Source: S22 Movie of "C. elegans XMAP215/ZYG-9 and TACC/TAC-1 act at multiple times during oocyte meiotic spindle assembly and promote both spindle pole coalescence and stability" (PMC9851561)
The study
The authors use fast-acting temperature-sensitive alleles of zyg-9 (XMAP215) and tac-1 (TACC), regulators of microtubule stability, and shift temperature at chosen stages while filming oocytes, whose spindles form without centrosomes, inside whole immobilised worms.

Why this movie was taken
It belongs to the experiments in which oocytes are moved from 15°C (permissive) to 26°C (restrictive) during metaphase of meiosis I, after a bipolar spindle has formed. It shows one tac-1(or455ts) oocyte, from the upshift to the end of meiosis I. GFP::TBB-2 (beta-tubulin; teal) marks microtubules and mCherry::H2B (histone; magenta) marks chromosomes. Single panel, Imaris 3D rendering of spinning disk confocal stacks (20 µm deep, 1 µm steps), one stack every 10 s, played at 5 frames per second. The view is rotated during part of the movie, so not every frame is a new time point. The orange sphere is an added marker for the upshift, not a structure. Scale bar 1 µm. No clock is visible in the frames seen.

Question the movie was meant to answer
What happens to the microtubules and chromosomes of an already formed spindle when TAC-1 is inactivated at metaphase?

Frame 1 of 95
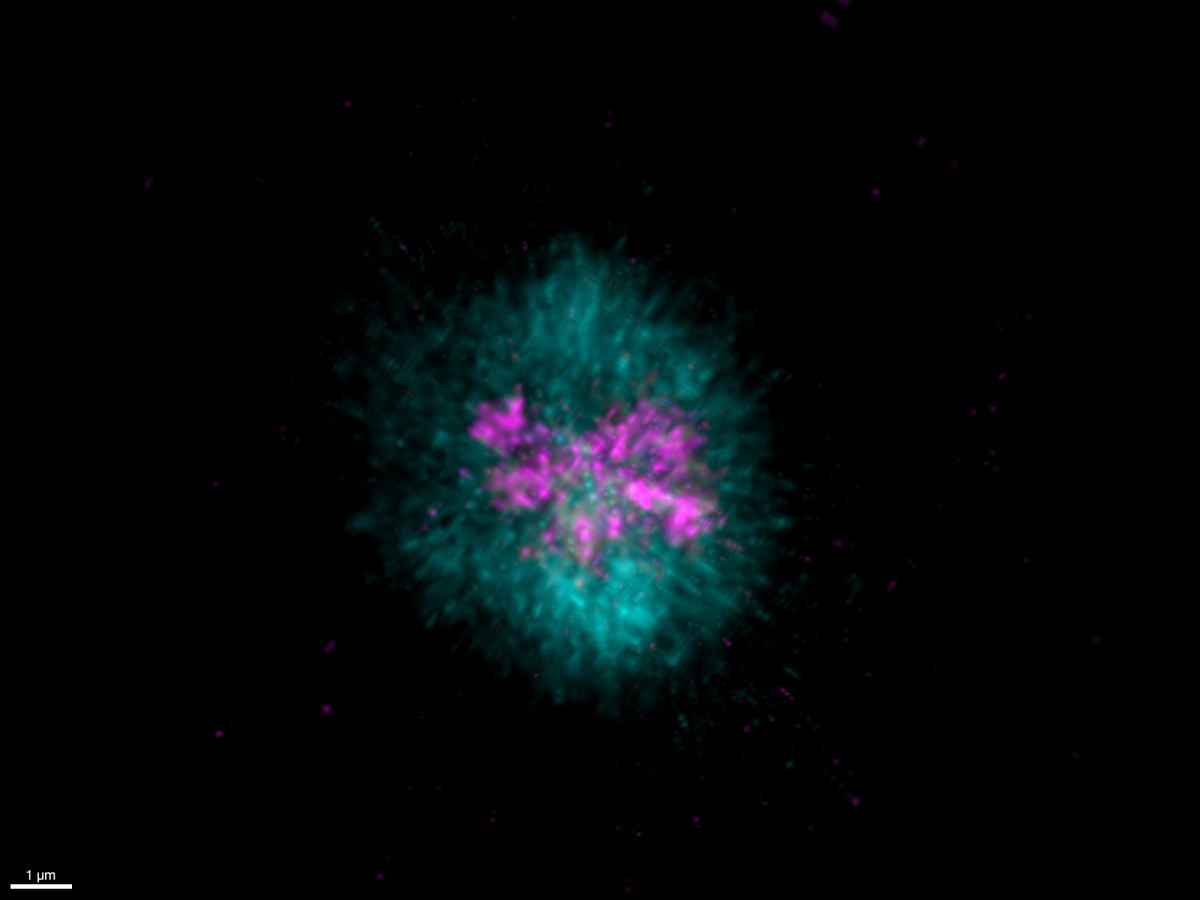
This oocyte holds its meiosis I chromosomes in a spindle built without centrosomes. In C. elegans, microtubules assemble around the chromosomes, and motors and crosslinkers sort and gather them into two poles. Six bivalents, each a pair of joined homologs, then align between those poles. Anaphase separates the homologs, and one set leaves in a polar body. With no centrosome to anchor a pole, its shape must depend on continual microtubule growth, turnover and bundling. TAC-1 and its partner ZYG-9 (XMAP215) regulate microtubule stability, so inactivating TAC-1 now asks whether a finished spindle still needs it.

At this moment the spindle looks bipolar and chromosomes occupy its middle, consistent with metaphase. GFP::TBB-2 is densest in two opposed regions, one on each side of the chromosomes and one brighter than the other, which I read as the poles. They are broad rather than sharply focused, and fainter microtubules surround the whole structure, about 7 µm across. The mCherry::H2B masses form a band roughly 4 µm wide; they overlap in this projection, so I cannot count six bivalents. The upshift marker is absent here, so this is probably the starting state, before loss of TAC-1 could have much effect.

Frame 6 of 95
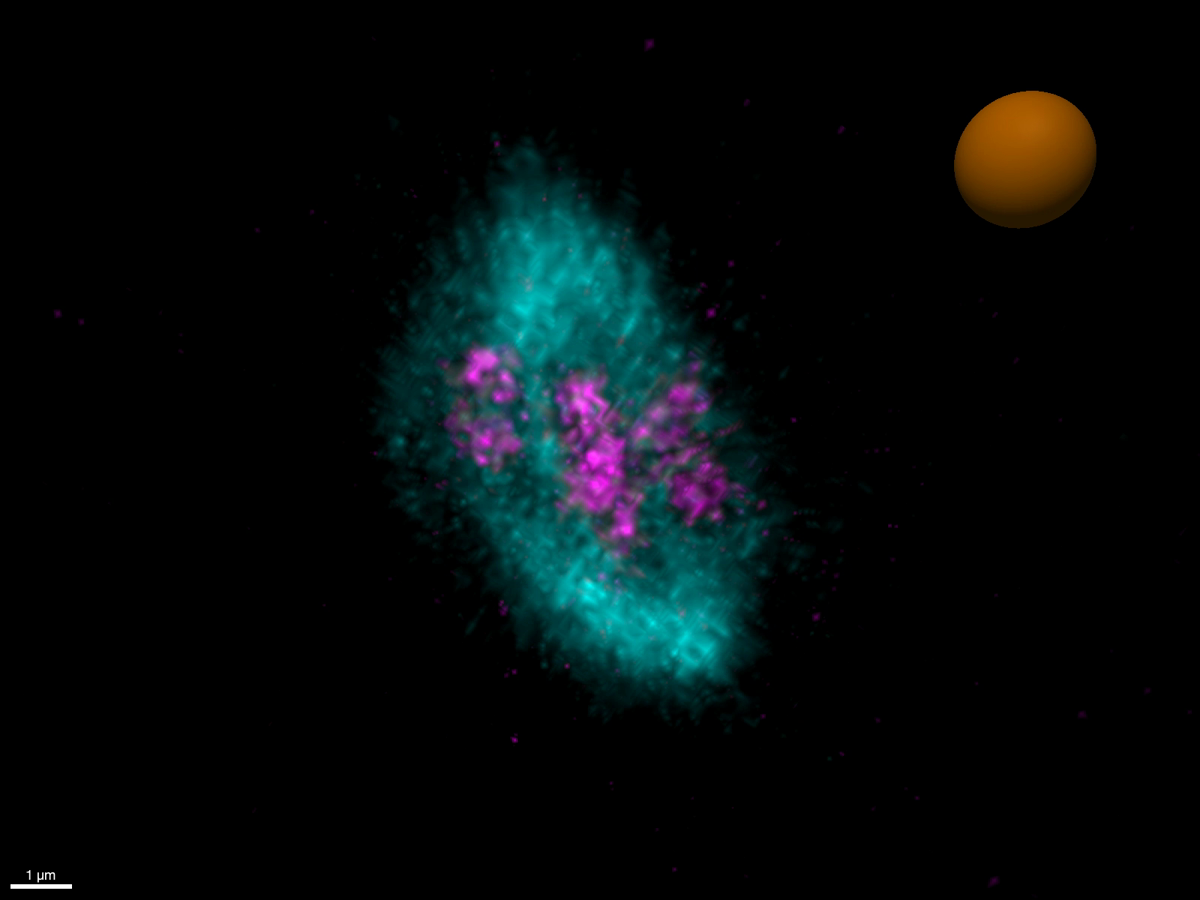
TAC-1 inactivation should now be beginning, since the upshift marker has appeared, but the spindle has kept its microtubules and both poles. If each frame is a new stack, only about 40 s has passed. GFP::TBB-2 still concentrates on opposite sides of the chromosomes, and the initially weaker pole now looks nearly as bright as the other. The outline changes from about 7 µm and rounded to almost 10 µm long and narrower. The spindle may be lengthening, but it could equally be tilting into view; if so, its earlier roundness was partly foreshortening. I would not attribute this to TAC-1 loss yet.

The chromosomes now resolve better. The outer mCherry::H2B masses form two-lobed pairs, roughly aligned with the pole-to-pole direction, as expected of bivalents whose homologs face opposite poles. The lobes remain close together and no two sets have moved apart, so the oocyte is probably still in metaphase.

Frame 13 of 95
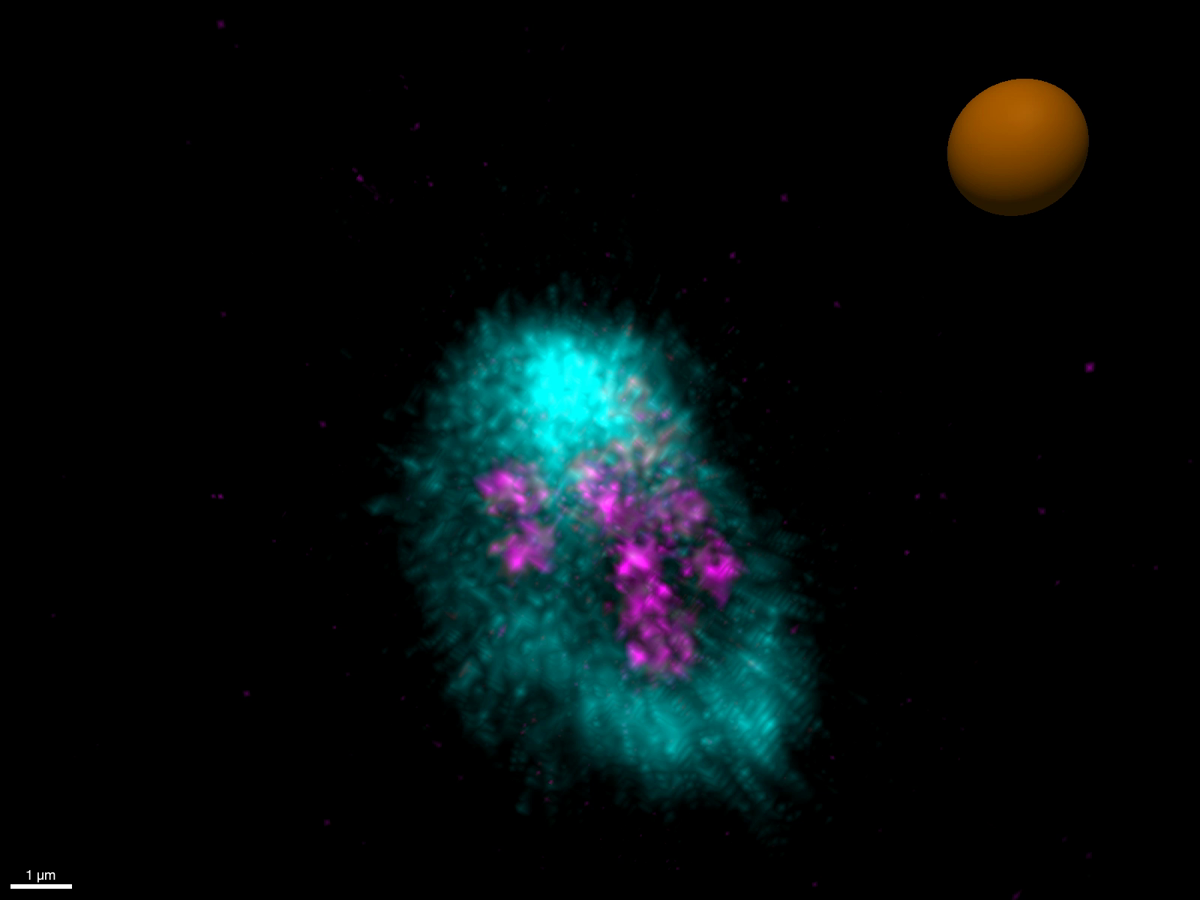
The spindle is losing its symmetry about 1–2 minutes after the upshift marker appeared (if each frame is a new stack). GFP::TBB-2 gathers into a compact, very bright focus at one pole, while the other, the brighter one early in this interval, fades and spreads into a wide crescent. Loss of TAC-1 is probably altering microtubule stability, so a pole held together only by bundling and turnover can splay. A change in viewing angle could exaggerate the contrast, but it has lasted over several frames.

The bivalents are also leaving their common plane. One mCherry::H2B mass moves out toward the broad pole, and fainter chromatin later appears beside the bright focus, so the chromosomes are strung along the spindle axis. This is not clearly anaphase: a two-lobed bivalent at the edge stays paired, and no two sets part. Uneven microtubule forces could cause this scatter, though tilt may contribute. The poles are still about 6–7 µm apart, which argues against sustained elongation.

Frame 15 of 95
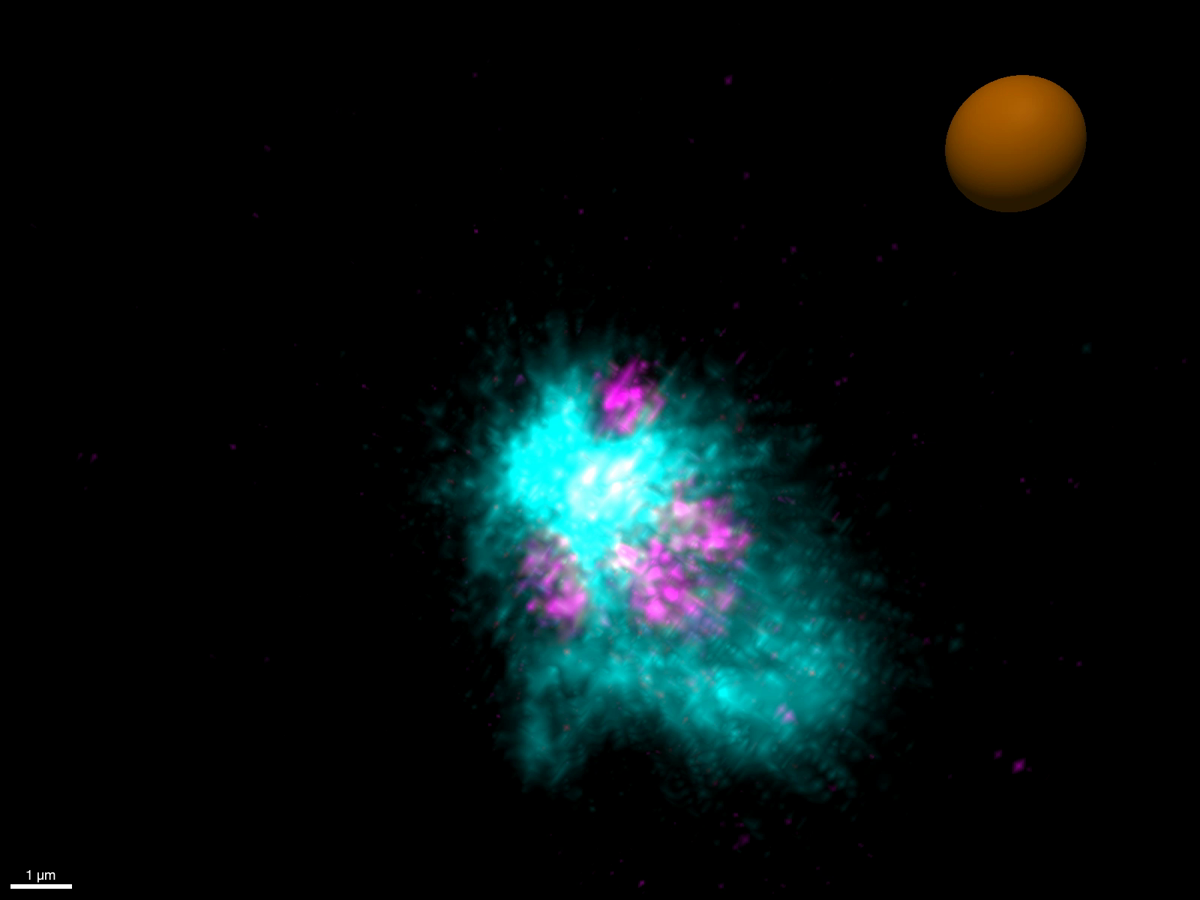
The spindle stays lopsided while its weaker pole opens into two arms. The dense GFP::TBB-2 region at the dominant pole broadens from about 2 to 3 µm and reaches toward the chromosomes. The weaker pole also brightens, by about 40%, and mCherry::H2B rises by about a third, so the whole spindle has probably come nearer the objective. The brighter dominant pole therefore gives no evidence that tubulin has moved across from the other. The splaying is a change of shape and depends less on brightness: microtubules at the weak pole part into two arms around a notch, and with TAC-1 impaired they are probably no longer held in a single bundle. In other work, removing ZYG-9 from finished oocyte spindles splits their poles within minutes, and TAC-1 depletion gives similar defects (PMC9757581). The poles also appear closer, about 4–5 µm apart rather than 6; the nearly stationary marker argues against a rotated view, but the spindle itself could be tilting.

The faint chromatin beside the bright focus is now a distinct mCherry::H2B mass at its outer edge, about 2–3 µm from the main group. Other chromatin overlaps the focus, and the mass nearest the weak pole has drawn back toward the rest. One isolated mass is not an anaphase set; this looks like misplacement, although I cannot tell whether it is a whole bivalent or one homolog.

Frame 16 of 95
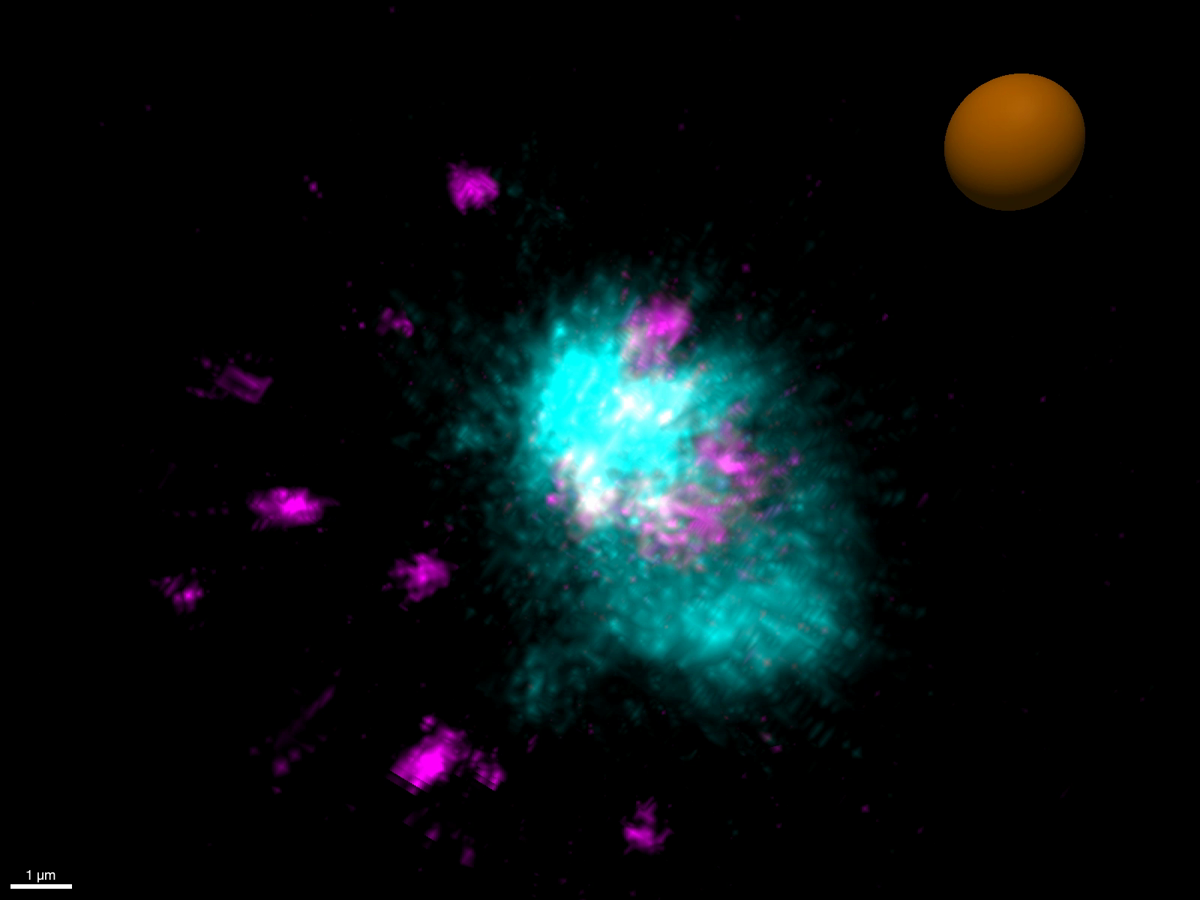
The spindle keeps its lopsided organisation while moving about 1 µm as a unit, probably through movement of the oocyte or worm. The dense pole, the isolated chromatin beside it and the weaker pole shift in nearly the same direction, and the poles stay about 4 µm apart, so the apparent shortening does not continue here. At the weak pole, one of the two arms fades while GFP::TBB-2 remains in a broad patch opposite. Microtubules may be depolymerising there as TAC-1 is lost, but a slight tilt could also do this in one frame.

About half a dozen or more separate mCherry::H2B masses now appear along one side of the spindle, some several micrometres away. They are unlikely to be expelled bivalents: they arrive together, lack associated GFP::TBB-2, and the spindle's own chromatin is still present. They are probably nuclei outside this oocyte, perhaps sperm brought into the imaged volume by that movement. I see no anaphase separation.

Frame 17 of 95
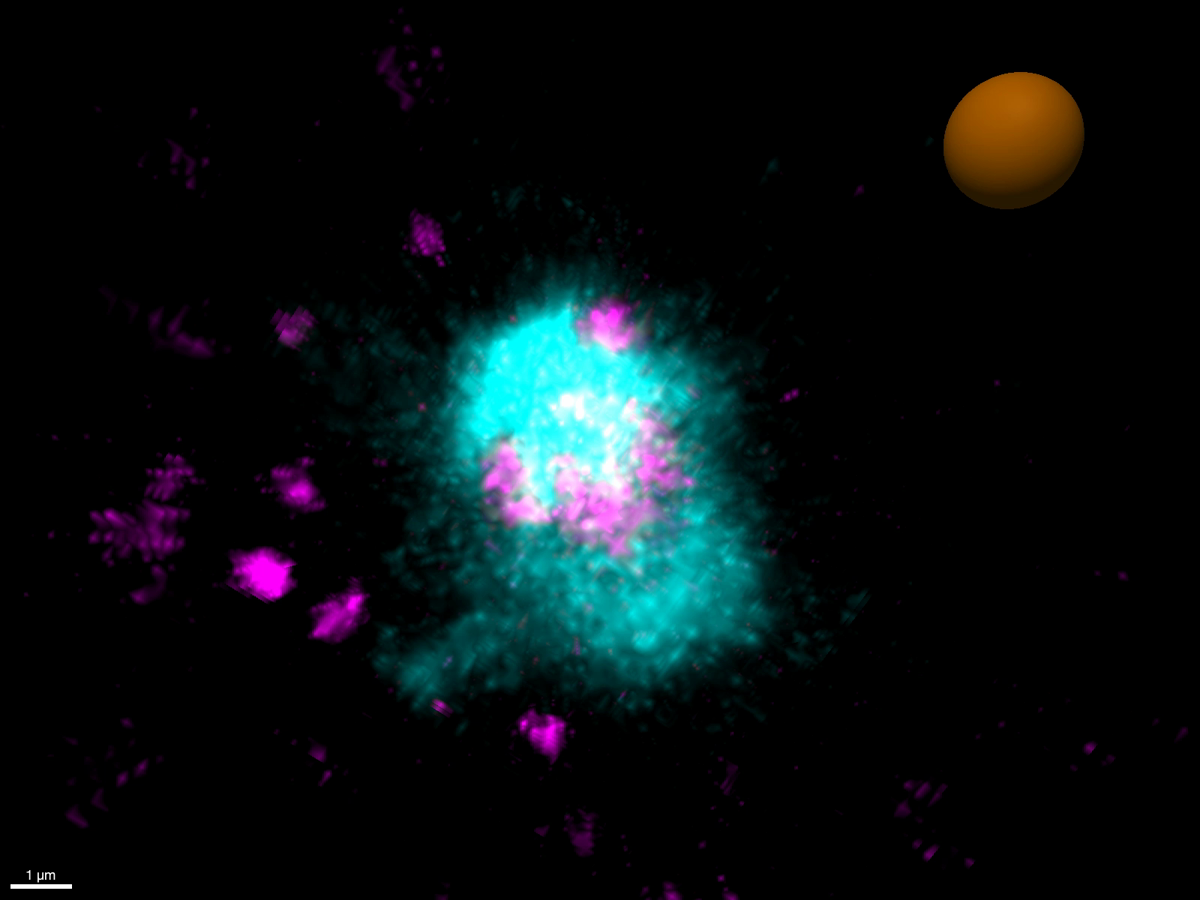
The dominant pole remains the brighter one, and the chromosomes gather against it instead of lying midway between two equal poles. The dense GFP::TBB-2 region has spread into a cap about 3–3.5 µm across, and the main mCherry::H2B masses form a curved row along its inner edge. The chromatin and the weaker pole brighten in the same step, so the wider cap may partly reflect a brighter image and need not mean that more microtubules have moved there. The isolated mass keeps its place on the cap's outer side, so its misplacement persists. As TAC-1 is lost, the opposite pole may no longer balance the forces on the bivalents, although tilt could also crowd them in projection.

The weak pole stays diffuse, about 4–5 µm from the dominant one, but its second arm is visible again, so its fading in the last note was not lasting depolymerisation. Splaying fits better than loss.

The spindle drifts another 1 µm or so. The surrounding mCherry::H2B masses rearrange without keeping their positions relative to it, which supports nuclei outside this oocyte, perhaps sperm. No two chromosome sets separate.

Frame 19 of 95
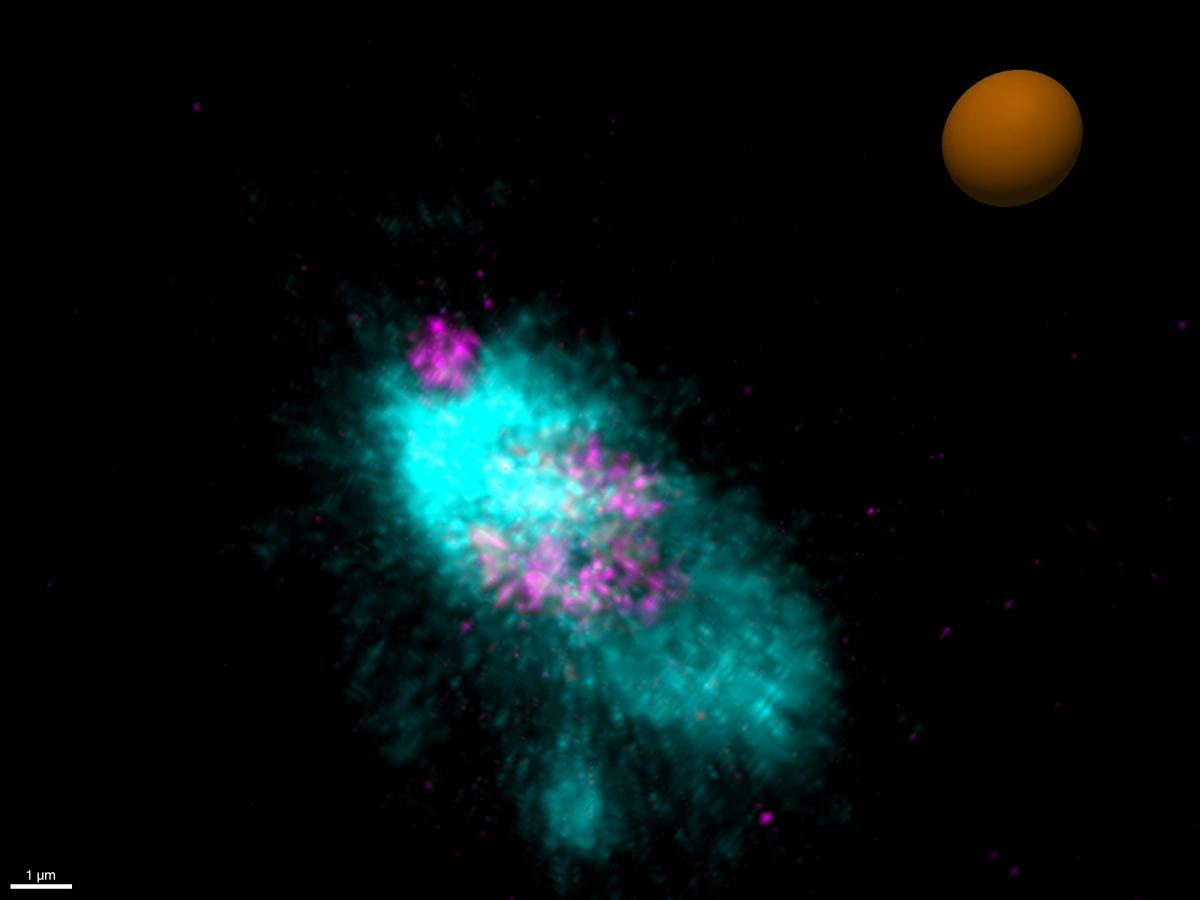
The spindle still has two unequal ends and seems to be turning within the oocyte, or with it. The pole-to-pole axis swings by about 20°, and the isolated chromatin stays about 1.5 µm from the centre of the dominant pole as its direction shifts the same way. The poles now lie about 6 µm apart rather than 4–5, and the main chromosomes occupy the space between them, though still closer to the dominant pole. So quick a recovery suggests that the earlier shortening, and some of the crowding against that pole, came from tilt. The unequal GFP::TBB-2 persists despite the turn, so it is probably real.

At the weak pole, one of the two arms now looks like a separate patch, joined by faint microtubules. It may be a splayed bundle or a small extra pole, but its position shifts so much that it could be outside material.

The mCherry::H2B masses divide into two groups across the axis, not toward the poles, so this is not anaphase. The surrounding nuclei have left the volume.

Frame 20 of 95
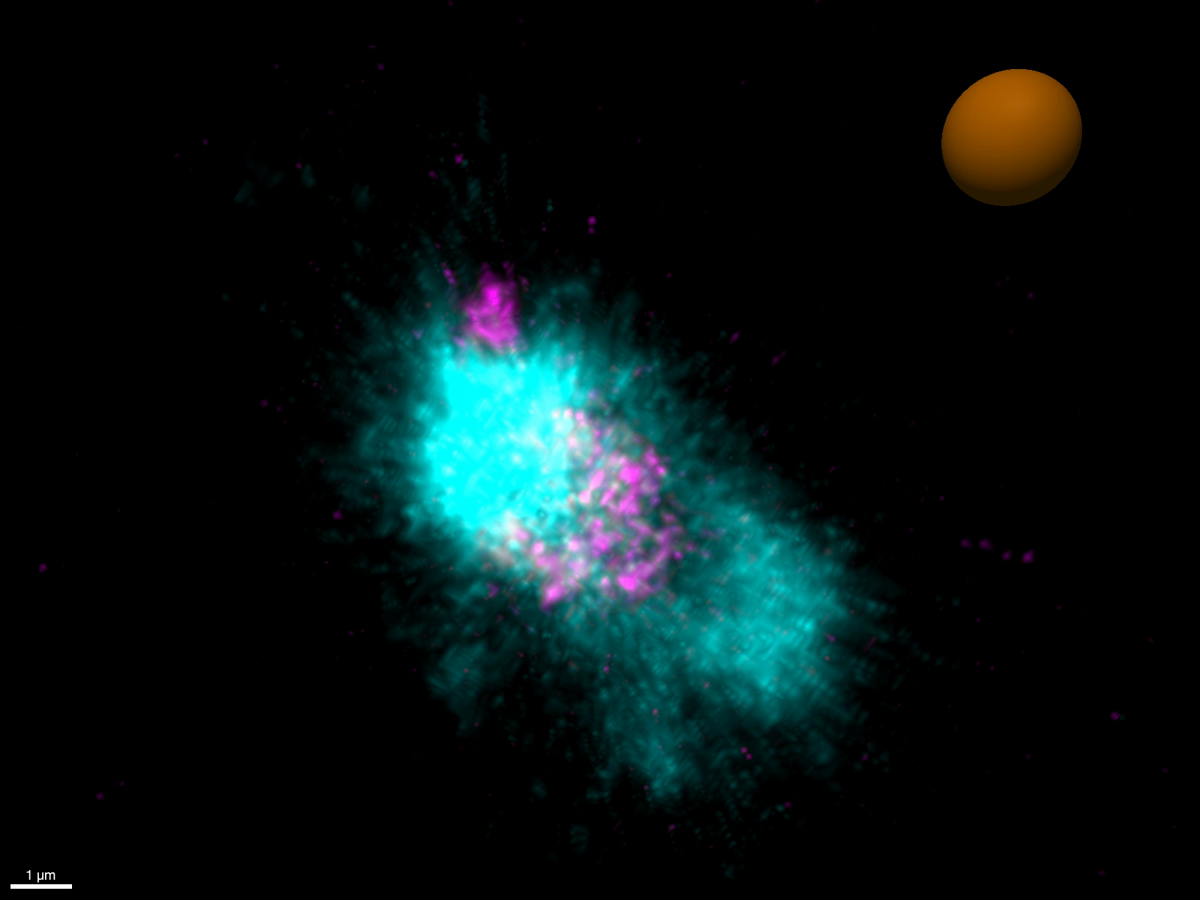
The spindle keeps its strongly unequal poles, and the bivalents remain grouped against the dominant one. Its dense GFP::TBB-2 now forms a more uniform mass about 2.5 µm across, while microtubules at the other end stay diffuse about 5 µm away. That persistence through further drift and slight turning supports a real imbalance. Probably, with TAC-1 impaired, microtubules still bundle around one pole but are poorly gathered at the other; tubulin brightness alone cannot say whether growth, turnover or crosslinking differs.

The two mCherry::H2B groups of the last note now join in one curved band along the dominant pole's inner face, so their gap was probably a matter of viewing angle rather than chromosome separation. The isolated mass stays on that pole's outer side, still apart from the others.

The small separate microtubule patch is fainter, and blends into the weak pole's fringe, which favours a splayed bundle over a stable third pole. There is no sign of anaphase.

